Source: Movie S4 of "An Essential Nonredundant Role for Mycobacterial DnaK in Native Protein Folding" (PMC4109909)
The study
The authors examine what the HSP70 chaperone DnaK does in Mycobacterium smegmatis, using DnaK depletion, protein solubility assays and live imaging of fluorescently tagged chaperones and aggregating proteins.

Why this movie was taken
It follows tagged DnaK in cells taken from a stationary phase culture and allowed to grow again. Strain MGM6003 carries DnaK fused at its C-terminus to mCitrine at the native chromosomal locus; this fusion is the only copy of DnaK in the cell. Yellow is DnaK-mCitrine (YFP channel, 250 ms exposure), overlaid on a grey DIC image that shows the cell bodies. Single panel. According to the general time-lapse methods, cells sit on an LB-based agarose pad at 37°C. One frame every 20 min, 17 h in total, 52 frames, played at 3 frames per second. No clock is printed. The white scale bar is not defined in the movie caption; it is 2 µm in the paper's figures and probably the same here.

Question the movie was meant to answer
Where is DnaK-mCitrine in cells leaving stationary phase, and does its distribution change, in the original cells and in their descendants, as growth resumes?

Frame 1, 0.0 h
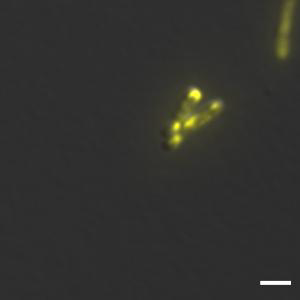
*Mycobacterium smegmatis* is a rod that grows by adding wall at its poles and divides by septation, so anything large and slow to diffuse in its cytoplasm tends to be inherited unevenly. DnaK, its HSP70, binds exposed hydrophobic stretches of unfolded proteins in an ATP-driven cycle: J-domain proteins promote capture, and GrpE drives nucleotide exchange and release. In other bacteria, DnaK also works with ClpB to pull proteins out of aggregates. Because DnaK-mCitrine is this strain's only DnaK, the signal reports the whole pool, both free chaperone and chaperone held at particular sites. Returning stationary-phase cells to rich medium tests whether that pool redistributes as synthesis and growth resume, and what descendants inherit.

At the start, the two short rods lying in a V hold much of their DnaK in discrete foci. One has an intense polar cap and a second focus toward its other end; its neighbour has foci near both ends and one along its body, with weaker signal between. DnaK is probably bound to proteins that aggregated during starvation, although clustering of the fusion itself could look similar. A third cell, only partly in view, has much more even DnaK, so the starting population is heterogeneous. Growth cannot be judged yet.

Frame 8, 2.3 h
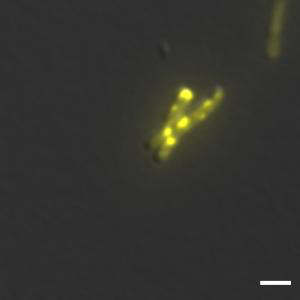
Both V-forming cells have left lag and resumed tip growth, while their old DnaK foci persist as anchored landmarks. Little changes through the first 0.7 h; by 1.3 h the cells are clearly longer, gaining roughly a third by 2.3 h. In the neighbour of the polar-capped cell, the three main foci keep nearly constant spacing while fainter cytoplasm appears beyond the outer two, so wall is being added at both poles. The capped cell extends mainly from its opposite pole; its cap stays terminal. Whether aggregate there hinders growth is unknown.

The foci brighten, cytoplasmic DnaK also rises, and a small focus appears along the capped cell by 2.3 h. New DnaK synthesis, partly recruited to existing aggregates, would explain this; fluorophore maturation could contribute. So far, recovery has not dissolved the deposits. The third cell shows no clear extension and dims, perhaps through bleaching without replacement, suggesting it has not resumed growth.

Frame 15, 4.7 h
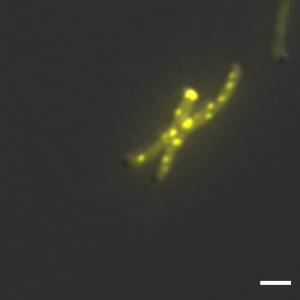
Polar growth is now fast, and it separates two classes of DnaK site. Both cells lengthen about 1.5-fold, with no clear septum yet. In the capped cell, the spacing from the cap to its old second focus is unchanged, while the cytoplasm beyond that focus more than doubles in length. The neighbour extends at both poles, around three old foci whose spacing holds.

The new cytoplasm fills with diffuse DnaK and small foci that shift and change in number between frames. One lies between the capped cell's two old deposits, approaches the neighbour's large focus and is midway again by 4.7 h. These probably mark DnaK on small, mobile assemblies of client proteins, perhaps newly made ones, although fragments shed from old deposits are also possible. Some inherited deposits look smaller, but the cap and the neighbour's largest persist, so large immobile aggregates are not being quickly cleared.

The third cell dims further without convincing elongation.

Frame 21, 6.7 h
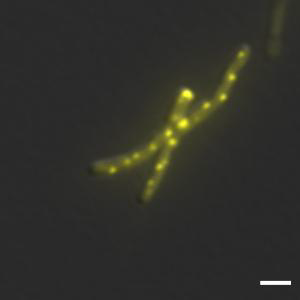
Both cells keep growing at their tips, the neighbour gaining about a third in length and the capped cell about a quarter by 6.7 h, as expected if one extends at two poles and the other at one. The inherited DnaK sites behave as fixed cargo within expanding cytoplasm. Cap and second focus keep their spacing as the capped cell extends at its other pole. The neighbour's three old foci also hold station, including a small outer one that mobile foci pass beside. Immobility therefore does not depend on brightness alone; that deposit may be attached or confined, perhaps by the nucleoid.

In the new cytoplasm, small DnaK foci spread along the arms, rearranging and changing number every frame. This fits DnaK exchanging among mobile client assemblies, although focal drift and merging foci could contribute. In the study's separate movie of the same strain growing without prior starvation, cells carry similar small foci, so these foci need not be starvation debris.

The old deposits dim somewhat; dilution, bleaching and slow disaggregation cannot be separated. No septum is resolved, yet the neighbour is now about 13 µm long if the bar is 2 µm, so hidden septa are plausible. The third cell remains non-growing and fades.

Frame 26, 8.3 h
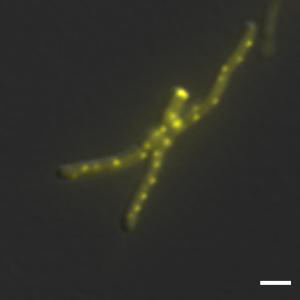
Growth is still confined to cytoplasm beyond the inherited deposits, and chain-like division may now be showing. Each original rod's lineage lengthens by roughly a quarter. Cap and second focus keep their spacing, as do the neighbour's large focus and the adjacent old one, while the arms beyond them extend. Old poles and their aggregates therefore stay central as new cytoplasm moves outward.

The small outer deposit now weakens my claim that it is fixed: by 8.0 h the nearest focus lies closer to the large one, and at 8.3 h two dim foci sit there side by side. It may have come loose, or a mobile focus may have replaced it. A similar sideways offset appears where the left arm leaves the centre, so daughters may be separating and slipping past one another, although no septum is resolved.

Small foci rearrange every frame, including between cap and second focus. The second focus now looks no brighter than they do, but defocus could contribute. The third cell still does not grow.

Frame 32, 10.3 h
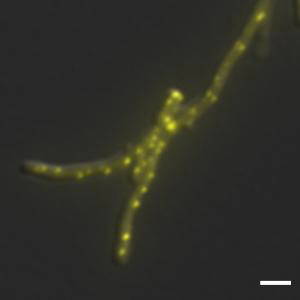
The capped lineage has now clearly divided, and the split shows how DnaK deposits are inherited. From about 9.3 h a rounded new pole emerges where the left arm meets the centre, and by 10.3 h it extends as a short stub beside the lower arm, while the arm's own inner end lies offset against it. This supports the separation I suspected from the earlier sideways offset. The inner daughter keeps the cap, with a dim focus still near the second focus's original position; the arm carries only small, shifting foci. The inner daughter grows from its new pole, which already holds small DnaK foci, while the capped old pole still shows no extension.

The tips of the left and lower arms each advance by roughly 2.5 µm in 2 h, assuming a 2 µm bar, and the right tip grows out of view past the third cell, which remains inactive. An offset at the right arm's base hints at a similar division. The cap looks dimmer and less extensive, whereas the neighbour's large focus and the small foci keep their brightness, so slow clearance of the cap is possible, though bleaching or defocus could contribute.

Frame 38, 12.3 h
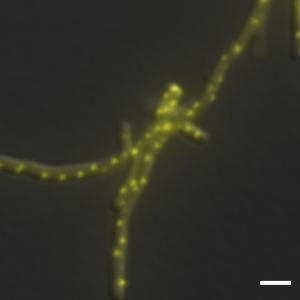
Both original lineages have now divided, and the new poles made by division are becoming growth sites. The offset at the right arm's base proves to be a separation: a pole emerges there by 10.7 h and extends as a stub, apparently continuous with the daughter holding the neighbour's large focus. The left arm's inner end also grows out, as a spur beyond the crossing, while the capped daughter's new pole pushes farther along the lower arm. New poles starting later than established ones fits other work on mycobacteria.

Fresh polar cytoplasm first carries weak, diffuse DnaK; the right stub then gains one focus by 11.7 h and two by 12.3 h, whereas the left spur stays nearly free of foci. Mobile assemblies probably enter or form after elongation.

The cap persists, but the large focus looks broader and dimmer after 11.7 h, and the second focus can no longer be identified confidently. Crowding, defocus and disaggregation remain possible, so the cap's earlier apparent clearance is less convincing.

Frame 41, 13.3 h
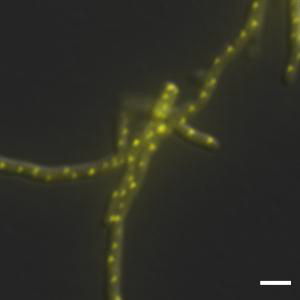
Growth is spreading to more poles made by division, and DnaK foci now populate the left spur, which was almost empty an hour ago. One clear focus lies along it at 12.7 h and at least two by 13.0 h, repeating the right stub's order of diffuse DnaK first, foci later. The stub lengthens by roughly 1 µm if the bar is 2 µm; its foci spread apart, leaving the extreme tip dim. DnaK assemblies therefore probably form in, or diffuse into, fresh cytoplasm as it matures.

Two faint, blurred projections appear or lengthen by 13.3 h. One leaves the right arm at its former kink from about 12.7 h and is probably a new pole from a division within that arm. The other emerges beside the capped daughter, in line with the right arm's free inner end on her far side. It may be that inner pole, growing over or under her, rather than the product of another division; a hidden division of the capped daughter is the alternative.

The neighbour's large focus is compact and bright again, so its apparent broadening was probably defocus or overlap rather than disaggregation. The cap persists, though narrower; the capped daughter's crowded interior still hides the second focus.

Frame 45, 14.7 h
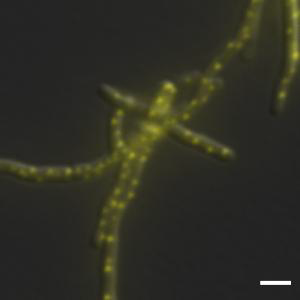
Growth continues from the poles made by division, and the blurred projections of the last interval prove to be cells. The one beside the capped daughter comes into focus as a slender rod and pushes roughly 1.5 µm farther out, assuming a 2 µm bar. At the right arm's former kink, two new poles now grow: the blurred one curves toward the capped pole and carries weak foci, while a second comes out on the opposite side of the arm by 14.3 h. Paired poles passing one another fit a division there, with both sisters elongating at the new septum-derived ends. The right stub gains a little over 1 µm, and its foci go from two to about four by 14.7 h, fluctuating between frames. The left spur hardly lengthens but becomes beaded too, so DnaK assemblies can accumulate without much local elongation.

A cell of unknown origin at the field edge extends faster, by nearly 2 µm, its foci trailing a dim tip.

The capped pole still does not extend, and its DnaK cap persists. The large focus stays fairly compact until 14.0 h, then smears as the crowded centre blurs. Because a similar broadening reversed earlier, this is not evidence of clearance.

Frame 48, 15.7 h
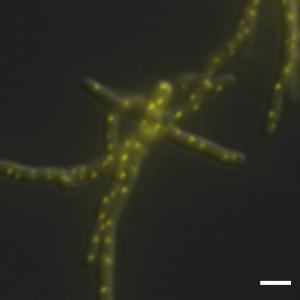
Recovery now looks like steady growth from poles made by division, with divisions continuing in the arms. Assuming a 2 µm bar, the edge cell advances about 2 µm in this hour, the capped daughter's new pole nearly 1.5 µm and the slender rod a little over 1 µm. The right stub and the later of the two poles at the right arm's kink gain somewhat less than 1 µm. The left spur again barely lengthens, so sister poles do not all grow at the same rate.

The left arm, smooth at 14.7 h, develops a kink by 15.3 h that becomes a sideways offset at 15.7 h. Earlier offsets like this proved to be separations, so this is probably another. The slender rod also bends sharply near its base, through division or through buckling as it grows against crowded neighbours.

DnaK keeps its two patterns. In growing cells, small foci change number and spacing every frame, consistent with mobile assemblies. The inherited cap stays at its non-extending pole. Beneath it, a bright focus at 15.3 h is replaced by two at 15.7 h, so the original second focus still cannot be identified. The neighbour's large focus remains unresolved in the blurred centre, leaving its clearance untested.

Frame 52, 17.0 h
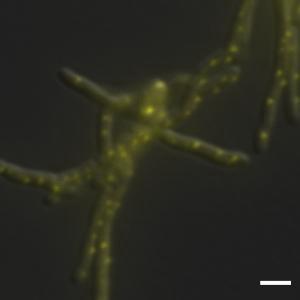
The left arm has completed another division: the sideways offset becomes a stub by 16.3 h and lengthens by 17.0 h, so it was a separation, and this new pole carries at least one DnaK focus early. Polar growth continues unevenly. Assuming a 2 µm bar, the slender rod gains about 1.6 µm, the edge cell and the capped daughter's new pole a little over 1 µm each, but the right stub well under 1 µm. The later pole at the right arm's kink advances slowly and gains foci close to its tip.

The cap persists at its non-extending pole after 17 h, though paler. Beneath it, two foci give way to one bright focus by 16.3 h, which lies farther from the cap at 17.0 h; merging or movement seems likelier than a return of the fixed second focus. The central glow breaks into smaller spots, leaving the large focus's fate unresolved.

Growing descendants thus carry dynamic DnaK foci, while at least one inherited deposit stays with its old pole. In this interval the cap dims less than the small foci do, so its paling gives no sign of preferential clearance; bleaching and focal drift affect both.

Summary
DnaK binds unfolded or aggregated proteins, so DnaK-mCitrine shows where chaperone is free and where it gathers, probably on client proteins. At 0 h, two stationary-phase rods hold much of their DnaK in large deposits, including an intense polar cap; a third cell has more even signal. By 1.3 h both deposit-bearing rods are elongating by tip growth, one mainly from the pole opposite its cap, the other from both poles. Main deposits keep their spacing while new cytoplasm extends beyond them, filling with diffuse DnaK and small foci that rearrange between frames. Division becomes evident at 9.3–10.3 h in the capped lineage and 10.7 h in its neighbour. New poles then grow unequally, and further separations follow to 17 h, including one in the right arm whose two new poles both extend. The capped daughter retains the cap throughout, though paler. The neighbour's large deposit is traceable to about 14 h. The third cell never visibly grows, and loses about half its signal by 4.7 h. Small foci probably mark DnaK exchanging among mobile assemblies. In the study's separate movie of GrpE induction, most DnaK-mCitrine foci disperse within about 2 h, so such foci are reversible and argue against fixed clumping of the fusion; the stationary-phase deposits were not tested that way.

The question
Partly answered. At 0 h, DnaK sits mainly in large deposits in two original cells, but is more even in the third. As growth resumes, those deposits remain with old cell material, while new cytoplasm and descendants carry diffuse DnaK and many small, changing foci; 0, 6.7 and 10.3 h show this best, and 14.7 h shows it persisting in descendants. This resembles cells growing without prior starvation in the study's companion movie, so descendants appear to return to the ordinary growth pattern. The 17 h frame still has the cap at its old pole. So the distribution changes mainly by adding a dynamic pattern beside inherited deposits, not by quickly dissolving them. Slow clearance stays open: the cap is too bright for the display until about 7–8 h, and later it and the small foci both lose roughly half their brightness. Client identity and generality also remain open, given bleaching, defocus, crowding, 20 min sampling and only two growing founders.

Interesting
The capped pole shows no extension for 17 h, while the opposite side and later new poles grow. The deposit may block polar growth, or may have collected at an already inactive pole. In growing M. smegmatis the old pole normally elongates more and a new pole speeds up after a lag (PMC10928101, PMC6978421), but a lag of about 3 h would not explain 17 h. The asymmetry is clear, but from one cell; pulse-labelling new wall across many capped and uncapped poles, with a polar growth marker such as Wag31, could test this.

The two founders with large deposits regrow, while the evenly labelled one dims without growing. In starved E. coli, more developed aggregates go with deeper dormancy (PMC8406143), so deposits alone do not predict failure here. Deposits may accompany recoverable dormancy, or the third cell may be dead. Confidence is low with three cells; initial DnaK pattern could be scored against regrowth and a viability dye in hundreds.

New polar cytoplasm often starts dim and diffuse and gains foci later (right stub, 11.7–12.3 h; left spur, 12.7–13.0 h). Nucleoid or ribosome entry, or client build-up, could set this order. Confidence is moderate, because one later pole had a focus early; fast imaging with nucleoid and ribosome markers, plus translation inhibition, would separate these.

